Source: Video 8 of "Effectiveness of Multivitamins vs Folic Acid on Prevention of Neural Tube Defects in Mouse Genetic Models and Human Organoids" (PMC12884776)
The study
The authors grow neural tube-like organoids, elliptical with a single central lumen, from human iPS cells in Matrigel over a 6-day induction. They compare control medium with added folic acid, multivitamins/minerals or inositol, in wildtype organoids and in organoids whose GCN5 acetyltransferase lacks its HAT domain (CRISPR deletion), and examine cell behaviours.

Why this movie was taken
It is the mutant organoid in control medium (no added nutrients; label "GCN5 KO_CON"), one of a set of movies used to count mitoses in wildtype and mutant organoids. Green is H2B-EGFP, a histone tag that marks chromatin, so nuclei and condensed chromosomes are visible. Single panel, spinning-disc confocal, imaged between induction days 5 and 6. About 5 slices, 2.5 µm apart, were typically taken per time point; how they are combined here is not stated. One frame every 3 min, printed clock 00:00:00 to 02:57:00 (h:min:s). Scale bar 15 µm.

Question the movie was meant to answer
How many cells divide in this mutant organoid during the recording, and when and where do they do so?

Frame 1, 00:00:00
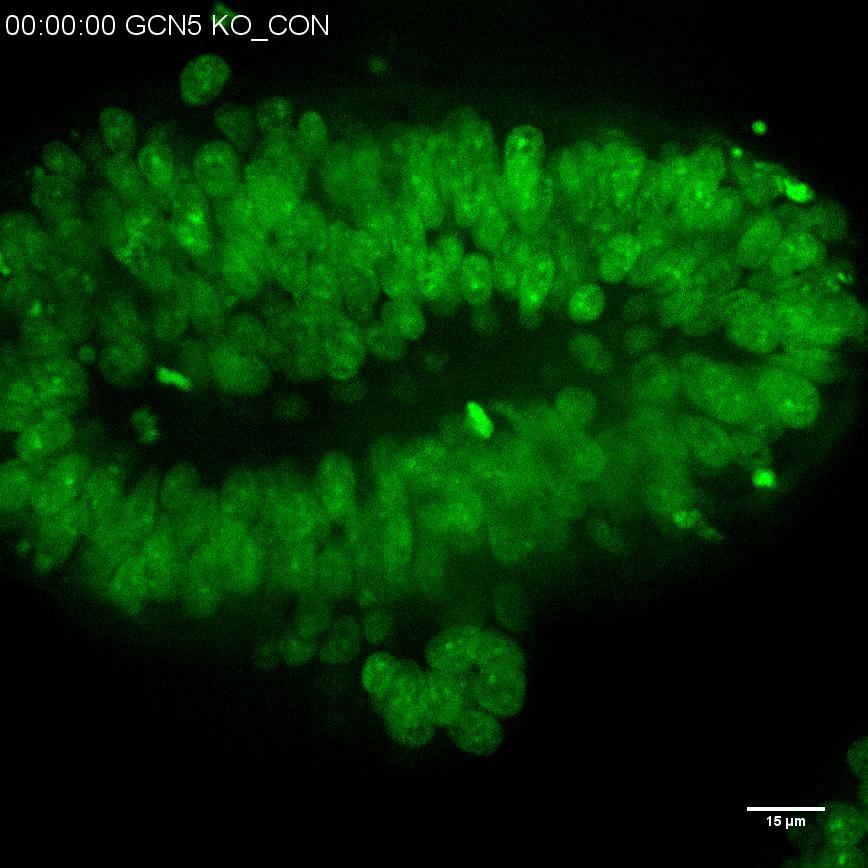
The organoid is a closed neuroepithelium, a model of the early neural tube, in which progenitors build a pseudostratified wall around one lumen. In such epithelia, each cell typically spans the wall, with its apical end at the lumen and its basal end at the outer surface. Its nucleus moves basally for S phase and returns apically to divide (interkinetic nuclear migration), so mitoses should line the lumen. GCN5 acetylates histones and other proteins; these cells lack its catalytic HAT domain and receive no added nutrients. The recording tests how often and where they still divide, though a mutant effect can only be judged against the companion movies.

The wall is already organised, with crowded, often radially elongated H2B-EGFP nuclei at many depths around a slit-like lumen. Mitosis is under way at the start: two cells on opposite sides of the lumen hold compact bars of chromatin, only about 6–7 µm long. Each could be a metaphase plate seen edge-on or one of two separated chromosome sets. A third, irregular clump lies about 11 µm from the bar at one end of the lumen and may be its sister set or a separate prometaphase cell. All three are apical, as expected. The small, intensely bright bodies near the basal margin are more likely pyknotic nuclei or fragments of dying cells, so brightness alone should not count as division.

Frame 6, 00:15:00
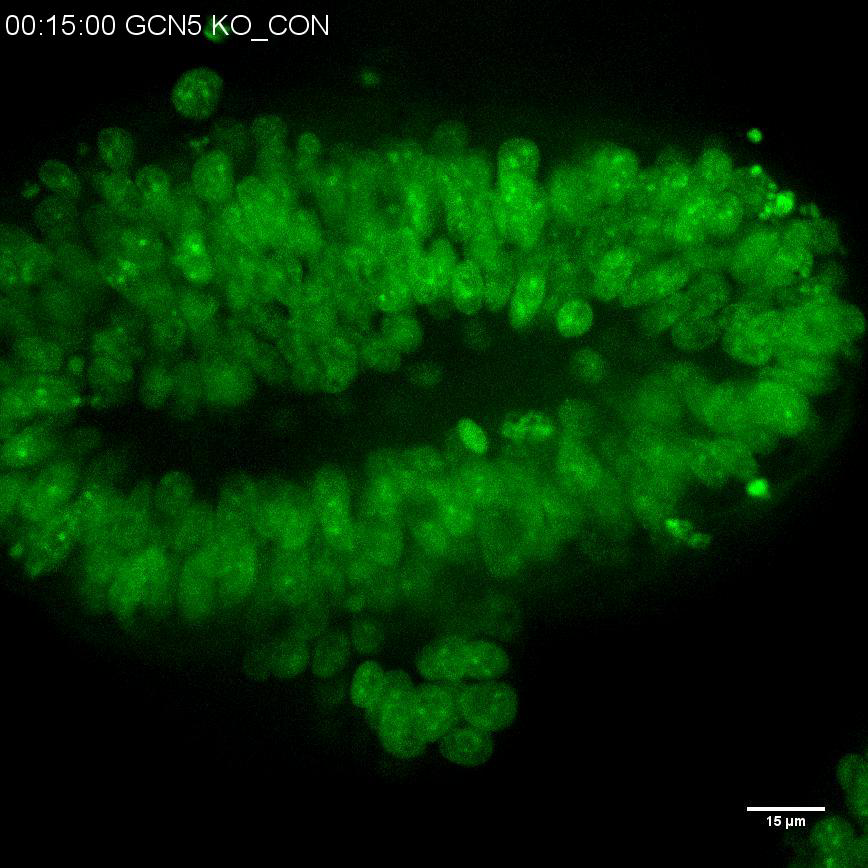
Apical progenitors are leaving mitosis at two places while another is entering it. Over 15 minutes, the bar of chromatin on one luminal face widens into a smooth, dimmer oval without splitting in view, which fits a daughter nucleus decondensing in telophase. Its sister set must then lie outside the imaged slices.

Beside it, a second nucleus appears from 12 minutes with coarse, clumped chromatin, as in prophase or prometaphase. Its texture differs too much from the smooth oval for it to be the obvious sister. Its sudden appearance may partly reflect drift into focus.

At the other end of the lumen, the short bar bends, turns and by 9–12 minutes becomes a smooth small oval among the apical nuclei, again a daughter rebuilding its nucleus. The clump about 10–11 µm away condenses into a tilted, bar-like set by 3 minutes and leaves the imaged slices by 9–12. The two are therefore probably one late anaphase or telophase pair rather than two mitoses. The bright basal bodies stay fragmented, supporting cell death.

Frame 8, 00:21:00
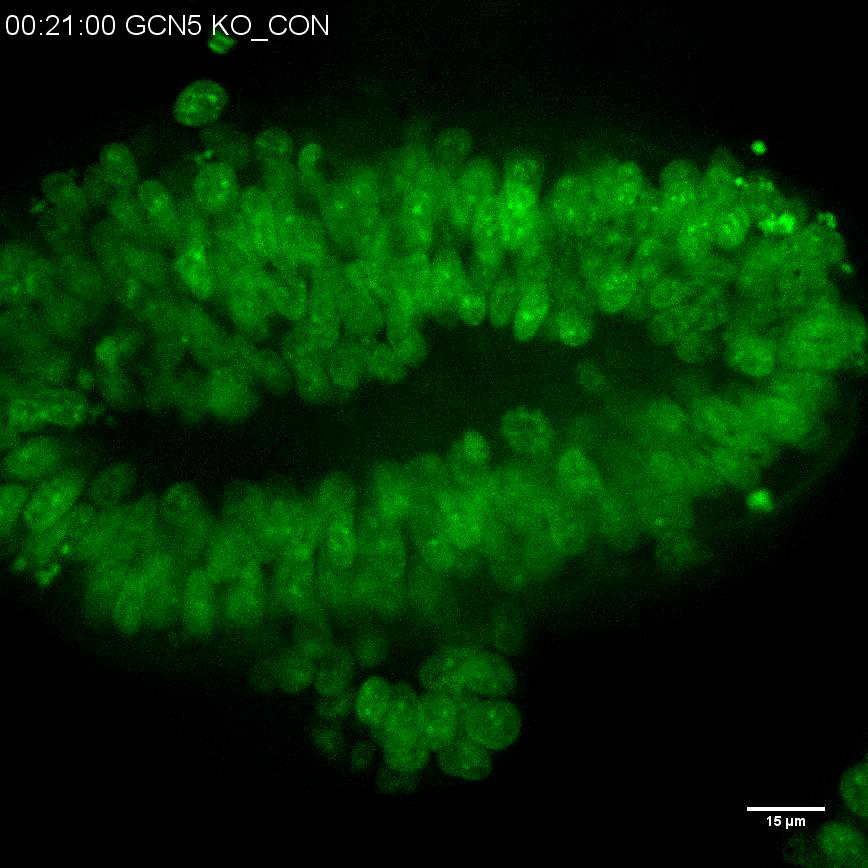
The clumped apical cell is probably now in prometaphase. Its condensed chromosomes open from a coarse, flattened cluster at 15 minutes into a ragged ring at 18, then a rounder ring about 9 µm across with a dim centre at 21. In other human cells, chromosomes often form such a ring around the early spindle after the nuclear envelope breaks down, before they gather into a plate. A late prophase nucleus with chromatin at its rim, or a plate seen end-on, could look similar. No sister separation is visible, so this is one mitosis in progress.

The neighbouring oval nucleus is slightly broader by 18 minutes, continuing its probable decondensation. By 21 it is dimmer and nearer the wall. That could be the start of basal return, but a shift in focus and tissue position changes many nuclei at that same frame, so neither its movement nor its fading is secure. No new mitosis is clear elsewhere along the lumen.

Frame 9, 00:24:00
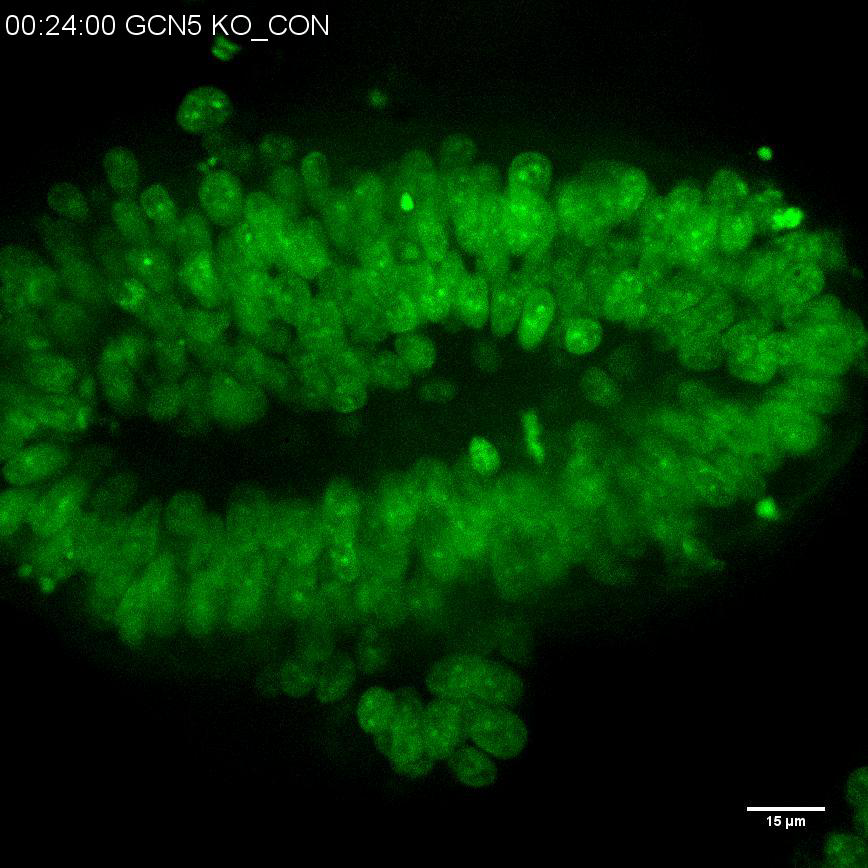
The clumped apical cell has reached metaphase. Its ring of chromosomes has become a single dense bar, about 10 µm long and 2–3 µm thick, with ragged edges, as expected when spindle microtubules hold chromosomes at the equator. This confirms a real mitosis. Three minutes is fast for full congression, so the earlier ring may already have been a nearly formed plate seen more face-on, which the spindle then turned; a focus shift leaves both routes open.

The plate stands roughly perpendicular to the luminal surface, so the spindle should lie along it. If that holds, both daughters would probably keep apical contact, as in symmetric neuroepithelial divisions elsewhere. No sister separation is visible yet.

The neighbouring oval nucleus is again bright, compact and at the lumen, so its dimming and apparent basal shift at 21 minutes were probably focus rather than basal return. It still fits a recently formed daughter, though its sister remains unseen.

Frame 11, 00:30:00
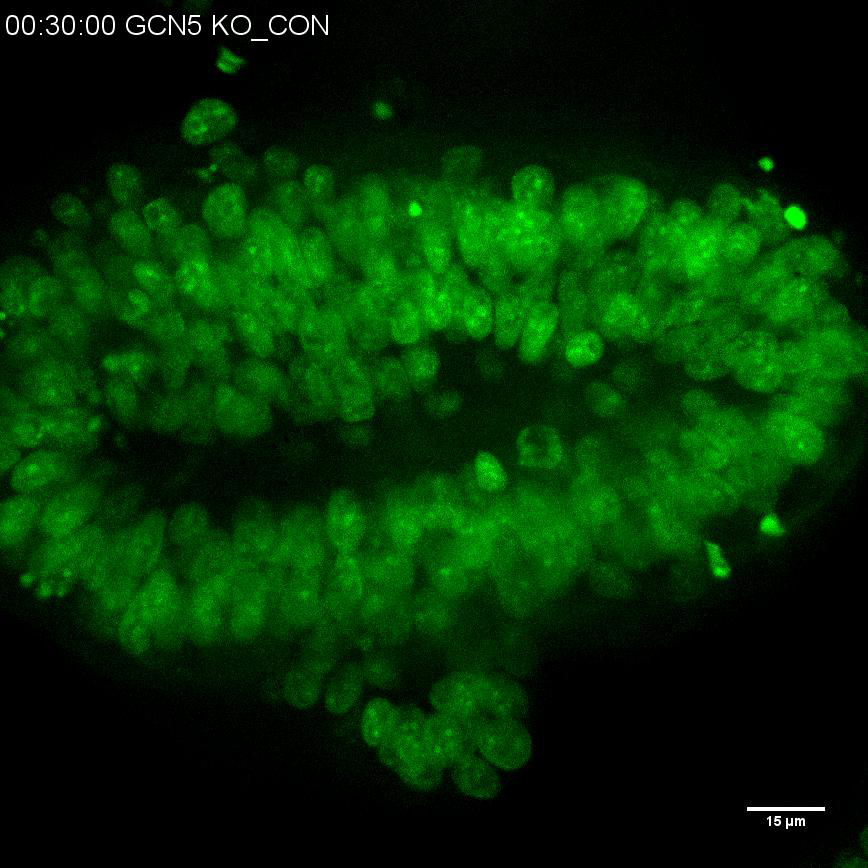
The apical cell holds in metaphase through 27 minutes, its chromosomes still a tight bar, then by 30 they open into a dimmer, squarish figure about 8–9 µm across with a dark centre. Two of its sides are thicker, roughly parallel bars about 5 µm apart, on either side of where the plate stood. The likeliest explanation is early anaphase, with two chromosome sets just parting. A plate swung nearly face-on could look similar, because metaphase plates are known to rock and rotate in other neuroepithelia, so division still needs the sets to move farther apart.

The plate stood roughly perpendicular to the lumen, so sets parting from it would travel along the luminal surface and both daughters could keep apical contact.

The neighbouring presumed daughter stays compact at the lumen, with no basal return yet. A bright elongated body sharpens at the basal margin; its position favours a dying cell over a mitosis.

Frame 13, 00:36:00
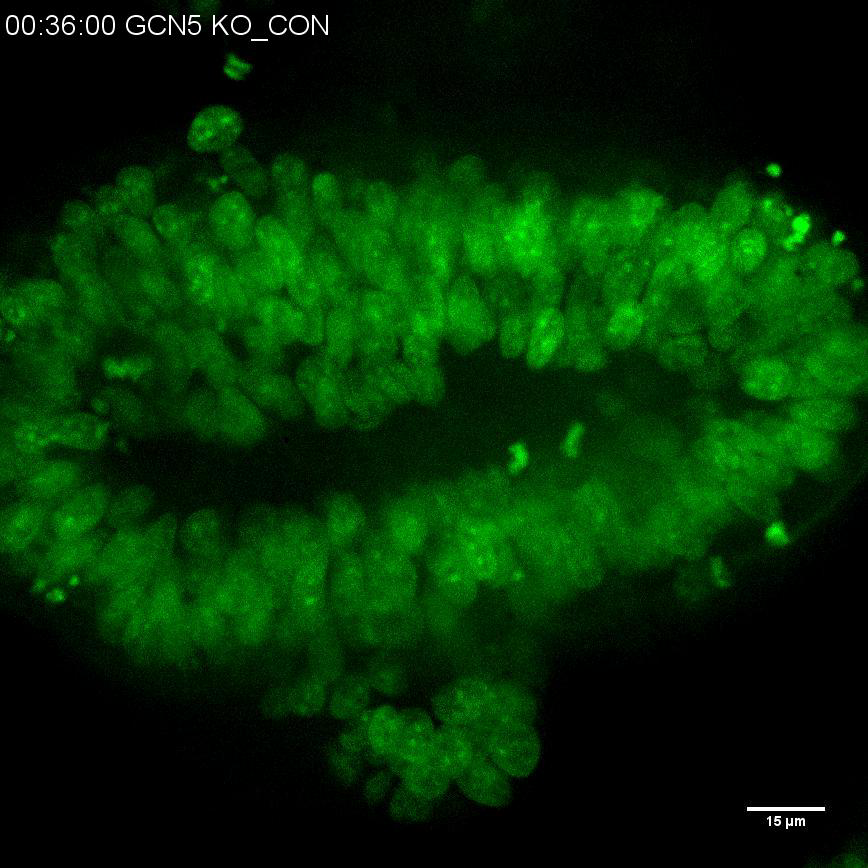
The apical cell has now divided its chromosomes, so this is the first mitosis followed from metaphase through segregation. By 33 minutes two parallel bars of chromatin lie about 10 µm apart at the lumen, and by 36 only slightly farther, about 11 µm, with one bar bent. Anaphase therefore began between 27 and 30 minutes, and most separation was done by 33, which fits late anaphase or early telophase. H2B-EGFP cannot show whether cytokinesis has begun.

The sets moved apart along the luminal surface, supporting a planar division in which both daughters could keep apical contact.

The older presumed daughter is gone by 36, but an apical nucleus on the opposite wall vanishes too, so focus rather than basal return may explain it. Near the far end of the lumen, a clumped bar about 7 µm long, in a dark, chromatin-free surround, sharpens. It sits roughly 10 µm from the visible lumen edge and is probably a second mitosis at its plate.

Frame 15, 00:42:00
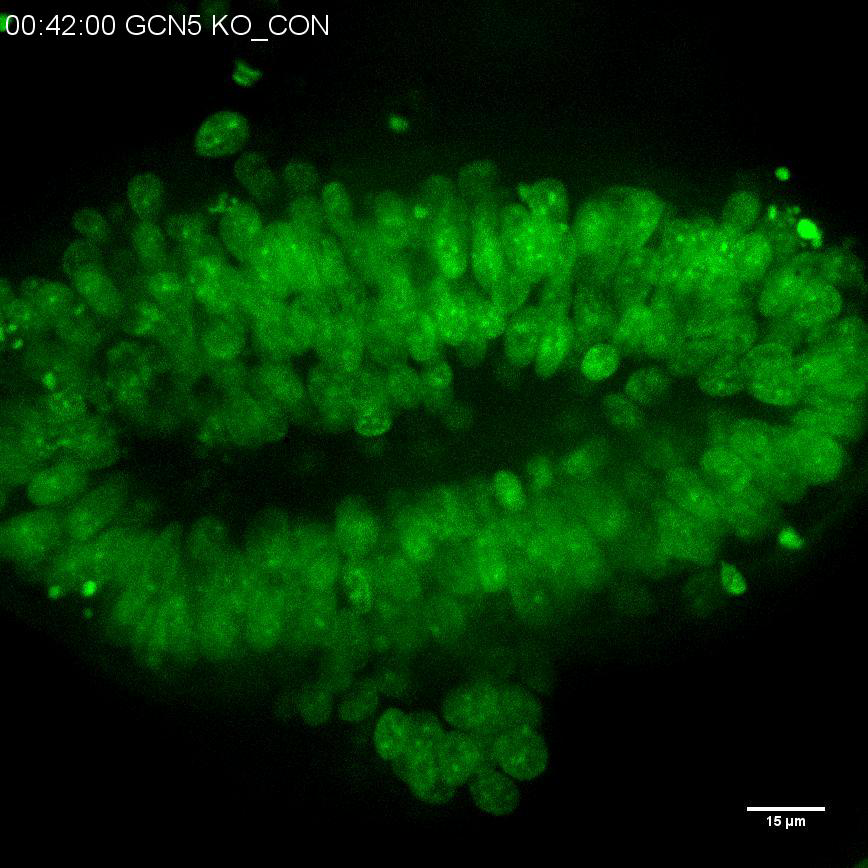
The divided apical cell is now in telophase, with both daughters starting to rebuild interphase nuclei. Its two compact H2B-EGFP bars become dimmer, softer ovals by 39 minutes and small blurred bodies by 42, as expected when chromosomes decondense inside re-forming envelopes. Part of the dimming is probably focus. The pair stays beside the same wall, and its spacing falls from about 11 to 8 µm, probably as the spindle disassembles and the daughters settle against each other, though tilt could also shorten it. Both remain apical, consistent with a planar division; cytokinesis is not visible.

The older presumed daughter reappears beside them at 39, along with apical nuclei on the opposite wall, so its loss at 36 was focus rather than basal return.

At the far end of the lumen, the second mitotic cell is still a clear plate at 39, about 9 µm long, parallel to the nearest luminal surface. By 42 the plate is replaced by a mottled oval with a brighter patch toward each side. Two sets beginning to part would explain this, and so would a plate turning face-on; distinct sisters are not yet resolved.

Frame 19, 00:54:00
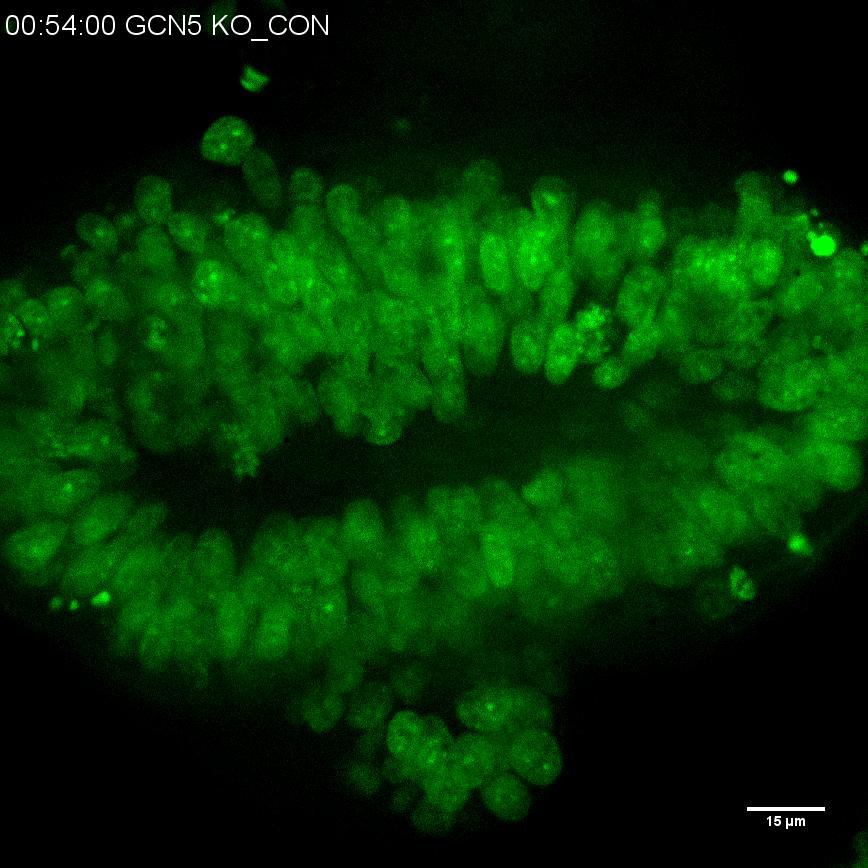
A second progenitor segregates its chromosomes near the far end of the lumen, and two further cells apparently enter division. The mottled oval resolves by 45 minutes into two roughly parallel bars about 10 µm apart, the one nearer the lumen compact and bright, the other fainter and deeper. They are about 13 µm apart by 51 and fade by 54. This is anaphase running into telophase on a steep spindle, with one daughter sent toward the lumen and one basally. The cell divided about 10 µm from the visible lumen edge, although the cavity may come closer above or below these slices.

Nearer the lumen on that wall, coarse chromatin tightens into a knobbly cluster by 48–54, consistent with prometaphase. Farther along the same wall, just basal to the round apical nucleus facing the first division, scattered chromatin granules sharpen at 51 and gather by 54 within a dark, chromatin-free surround. Inward gathering in cleared cytoplasm favours prometaphase over nuclear fragmentation, but neither cell has yet formed a clear plate.

The first telophase pair and the older presumed daughter beside it both blur into their neighbours from 45, probably through focus, so basal return cannot be judged.

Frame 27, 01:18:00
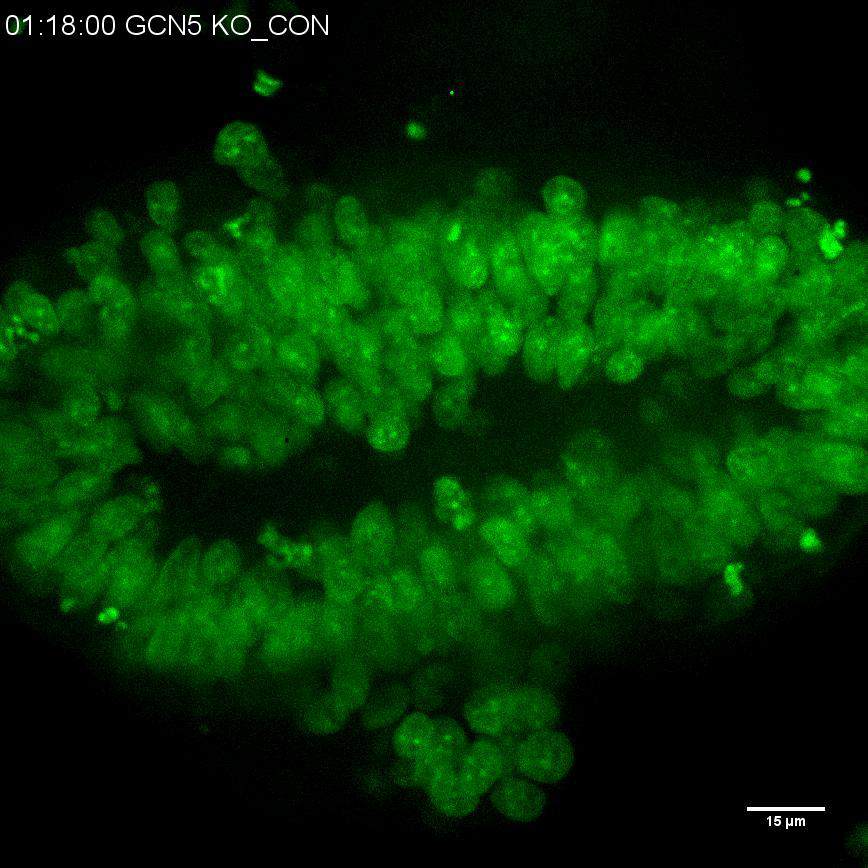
Mitotic entry now shows on the wall where the first division took place, and one new cell can be followed from chromosome condensation to alignment. Coarse, clumped chromatin appears on the luminal face at 66 minutes, consistent with prometaphase, and by 75 it is a dense bar about 10 µm long, as in metaphase. The plate stands roughly perpendicular to the lumen, again predicting a planar division. At 78 it is broader and knobbly, which could be plate tilt or early anaphase; two sets are not resolved. Further along that wall, a second apical cell shows irregular condensed clumps at 75–78, probably prometaphase.

Across the lumen, the earlier prometaphase cluster near the far end opens into a ring about 9 µm across at 63 minutes. By 66 the ring is only about 6 µm wide, and by 75 it is a compact, bright lump. A chromosome set seen along the spindle would shrink this way in anaphase and telophase, so this cell has probably segregated, with its sister outside the slices; a tilting or defocusing plate is not excluded. On the same wall, the granular cell draws into a short dense band at 57, then breaks up into scattered granules that thin out by 78. No sister sets appear, so fragmentation is now as likely as mitosis.

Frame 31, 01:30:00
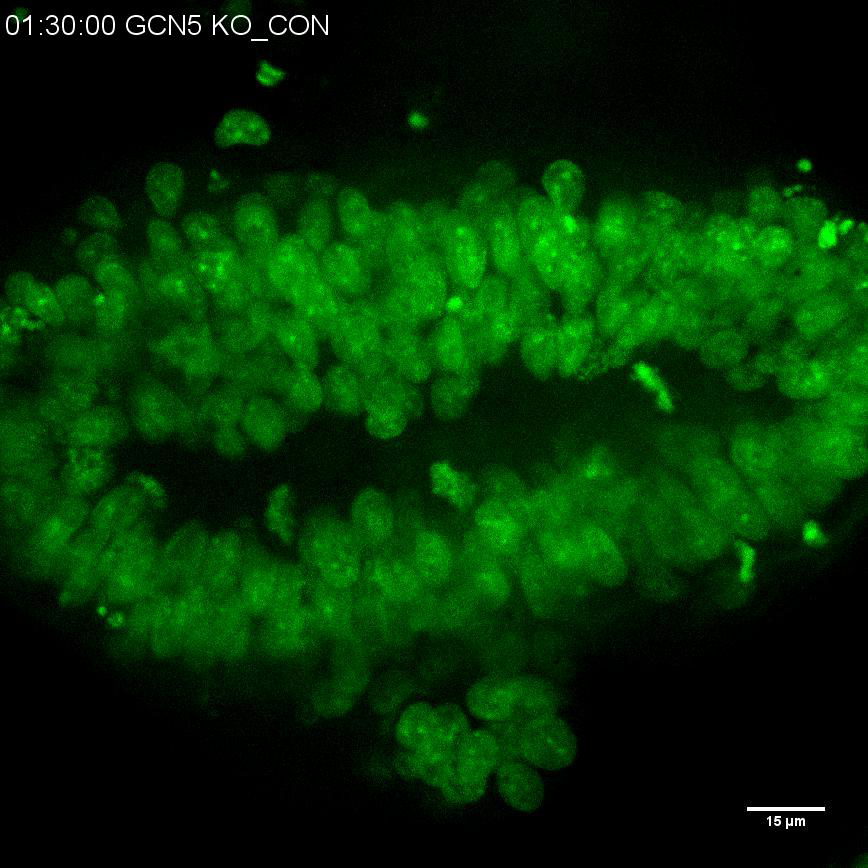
Three luminal progenitors are now in mitosis together, and none has separated its chromosomes. The first cell on the recently active wall alternates between a knobbly cluster and a ring-like shape, and is still one broad clump at 90 minutes. The early-anaphase option I raised at 78 minutes is therefore unlikely: the plate is probably tilting or still incompletely aligned. Fifteen minutes after its first bar, it may be waiting at the spindle checkpoint, though this alone does not show a mutant delay.

Its neighbour gathers scattered clumps into a bar by 84 minutes, confirming mitosis. On the opposite wall, a faint chromatin patch becomes a coarse cluster by 87 and a metaphase plate about 11 µm long by 90. Beside it, a compact nucleus gives way to granular chromatin, either mitotic entry or fragmentation. Nearer the far end, the lump left by the shrinking ring softens into a small, smooth nucleus at the lumen by 84–90, which supports telophase. Mottled chromatin at the far end is only a candidate.

A bright 3 µm body travels about 14 µm apically through the wall in 12 minutes. It is probably an apoptotic fragment, perhaps carried inside a neighbour.

